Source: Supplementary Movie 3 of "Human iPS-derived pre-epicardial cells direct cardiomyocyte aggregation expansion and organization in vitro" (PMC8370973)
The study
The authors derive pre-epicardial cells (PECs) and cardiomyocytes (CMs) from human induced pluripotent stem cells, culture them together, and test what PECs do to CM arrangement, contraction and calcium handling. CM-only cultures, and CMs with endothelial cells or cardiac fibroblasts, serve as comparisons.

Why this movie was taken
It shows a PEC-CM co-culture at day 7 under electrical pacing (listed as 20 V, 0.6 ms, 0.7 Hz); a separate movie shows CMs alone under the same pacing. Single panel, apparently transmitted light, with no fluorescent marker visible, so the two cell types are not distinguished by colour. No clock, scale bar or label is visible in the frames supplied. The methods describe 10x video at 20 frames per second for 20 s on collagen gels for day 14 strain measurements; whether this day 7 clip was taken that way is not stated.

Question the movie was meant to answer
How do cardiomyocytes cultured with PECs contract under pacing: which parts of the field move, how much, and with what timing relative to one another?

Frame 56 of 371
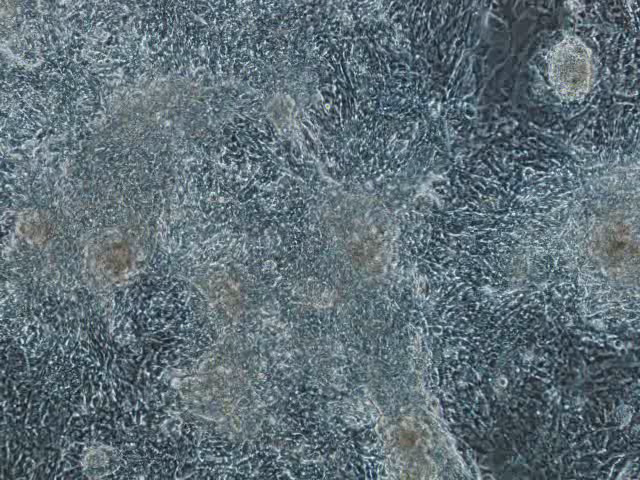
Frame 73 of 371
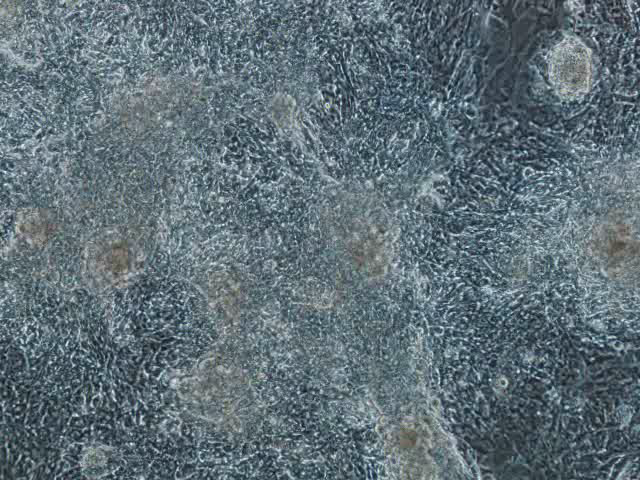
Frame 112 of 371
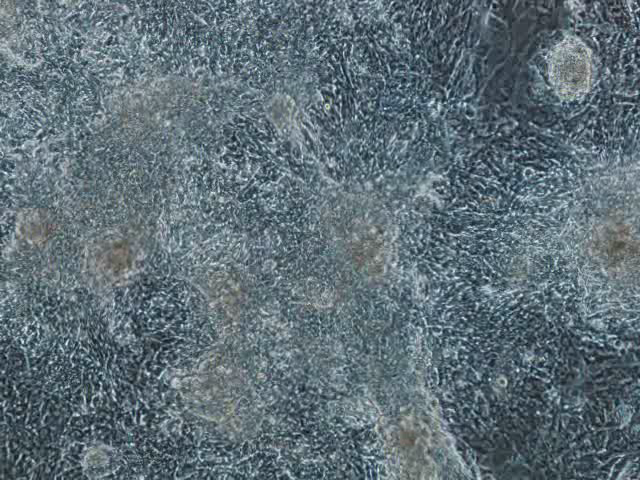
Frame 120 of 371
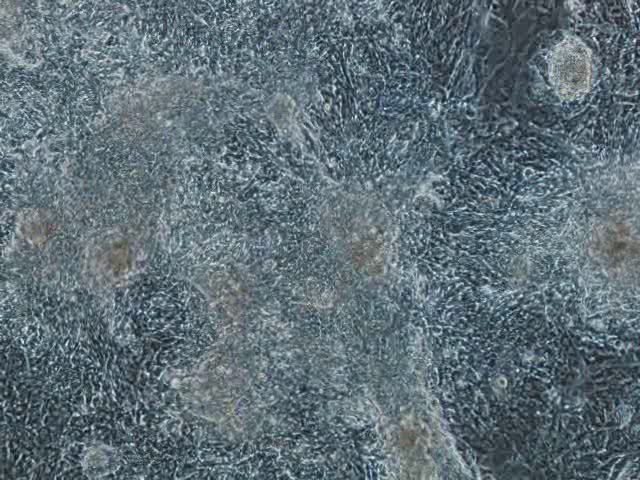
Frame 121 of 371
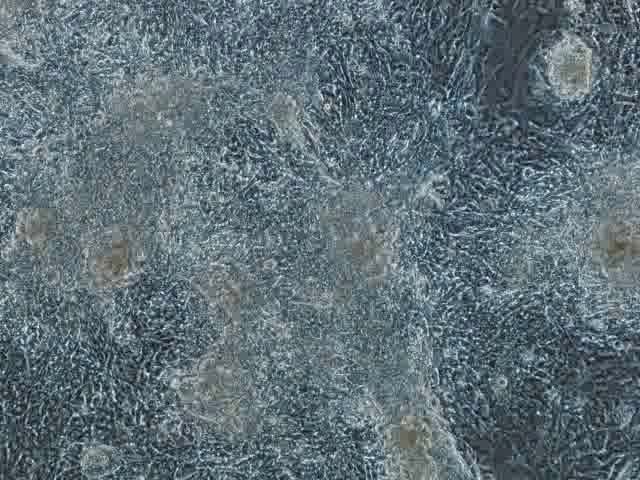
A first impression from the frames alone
The tissue pulls toward several mounds at once, stretching the sheet between them at each beat. Seen (displacement measurements in the notes): cells slide toward their nearest mound, local area falls by up to about 6 percent around mounds, and the sheet between is stretched by up to about 5 percent, repeatably. Inference: the mounds are contractile condensations, and much of their work stretches neighbouring tissue instead of giving one net shortening. Cells between mounds may be active and overpowered, or largely non-contractile; the background does not describe this push-pull arrangement. One averaged strain value would partly cancel it.

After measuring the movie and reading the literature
Beating heart-cell mounds stretch the tissue between them
In one movie of human heart muscle cells grown with pre-epicardial cells, 8 of 10 clear mounds shrink at each of six measured beats while tissue between them lengthens in the same places, and a similar push-pull appears in two of the paper's movies not described as pre-epicardial co-cultures, strongly in one and weakly in the other.

Heart muscle cells grown with pre-epicardial cells gather into brownish mounds. The first reader saw mounds shrink and the sheet between them stretch at each beat. The movement is real. Its cause is untested here: this movie has no cell marker, calcium or force signal.

In one field, over six beats, the map of local area change is nearly identical (correlation 0.98-0.99), about -6% to +5% against 0.5% between resting frames. Of 10 clear mounds, 8 shrink by more than 2%; two bright bodies do not. This count uses a colour cut set afterwards: of all 17 raw colour maxima, including border and faint ones, 10 shrink and 7 expand. Across the whole field, without choosing mounds, brown colour and shrinkage go together moderately (r -0.44; 0 of 500 shifted maps as extreme). Some shrinking patches have no mound. Movement toward the nearest mound is a tendency (mean cosine 0.33), with a hand-chosen list. A second tracking method gives the same map (r 0.96), and blur alone does not. Percentages depend on smoothing.

All four sampled stretched zones lengthen mainly on one axis, and none of six shortens first in the single beat timed; but three of seven shrinking zones rise no earlier than they do. This fits strong aggregates pulling on weaker or passive tissue, and does not exclude active, weaker cells. The paper supports the cell identities indirectly: cardiomyocytes in aggregates with pre-epicardial cells between (Figs 4c, 5a), and no calcium transient in paced pre-epicardial cells (Supp. Fig. 5e). The claim that much of the work stretches neighbours is unmeasured.

The pattern appears in 3 of 5 other movies opened. Movie 4, not described as a co-culture, is clearest (3 of 3 beats). Movie 5 shows it in one beat. Movie 2, cardiomyocytes alone, is weak, with 3 of 5 frame pairs agreeing. Movie 1 is inconclusive and Movie 7 unusable. So it is not shown to be special to pre-epicardial co-culture.

The paper reports aggregates and pooled strain from contracting areas; I found no strain map or stretched tissue in what I read, and Supp. Fig. 3 was not viewed. PMC9299844 already models stronger cells stretching weaker neighbours. What is left is modest: a repeatable map, in one co-culture field, of tissue stretched a few percent each beat. Marking both cell types with calcium imaging in the same field would decide what that tissue is.

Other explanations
1. Focus change or tracking artefact: about 4%. For: sharpness falls at peak and correlates with strain (r 0.34), so some lift is likely. Against: blur alone gives at most 0.5% strain; block matching gives the same map.
2. Stretched zones are active but weaker cardiomyocytes losing a tug-of-war: about 40% as the main account of those zones. It is a version of the general explanation, not excluded by it. For: Movies 2 and 4; PMC9299844 models it. Against: 0 of 6 zones shorten first, which does not exclude simultaneous, weaker activity.
3. Conduction delay alone: about 6%. Shrinking zones differ by 2.4 frames in half-rise, but stretch persists at plateau in the one beat timed.
4. A PEC-specific mechanical arrangement: about 8%. Against: Movie 4 and, weakly, Movie 2. One field per condition, unmatched scale, so a PEC effect on strength is untested.

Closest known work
Nearest: PMC9299844 (opened by keyword), hiPSC-CM monolayers on rigid substrates: heterogeneous cell-to-cell motion, and a model in which stronger cells shorten while adjacent weaker cells are stretched. Same principle. Different: CM-only, cell scale, multiphasic, stretch modelled. Left as new: a measured, beat-repeatable map of stretch between multicellular mounds, in one PEC-CM field.
PMC7511828 (opened): motion vectors in hiPSC-CM sheets; suggests the central region may be passively stretched; no mounds. PMC12141862 (opened): image correlation and principal strain in CM with cardiac fibroblasts on micropatterns; focuses on alignment. PMC9541716 (opened): externally applied stretch; less close. PMC8370973 (source, opened): aggregates and pooled strain. Searches in checks covered titles and abstracts only, so absence is weak evidence.

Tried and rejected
Rejected: focus/blur, single-estimator artefact, drift, chance overlap of colour and shrinkage, conduction wave alone (one beat), PEC-specificity.
Failed or unfavourable: timing a check gave no output and was rerun on one beat; block matching in a check crashed and was redone; Movie 1 Venus link weak or nil; Movie 4 darkness link p 0.18; 2 of 5 Movie 2 frame pairs disagreed; 7 of 17 raw colour maxima expand. My earlier claim of 4 of 4 movies is withdrawn: Movie 1 does not count. Not run: border motion, timing in the other beats, nearest-mound test with an automatic mound cut.

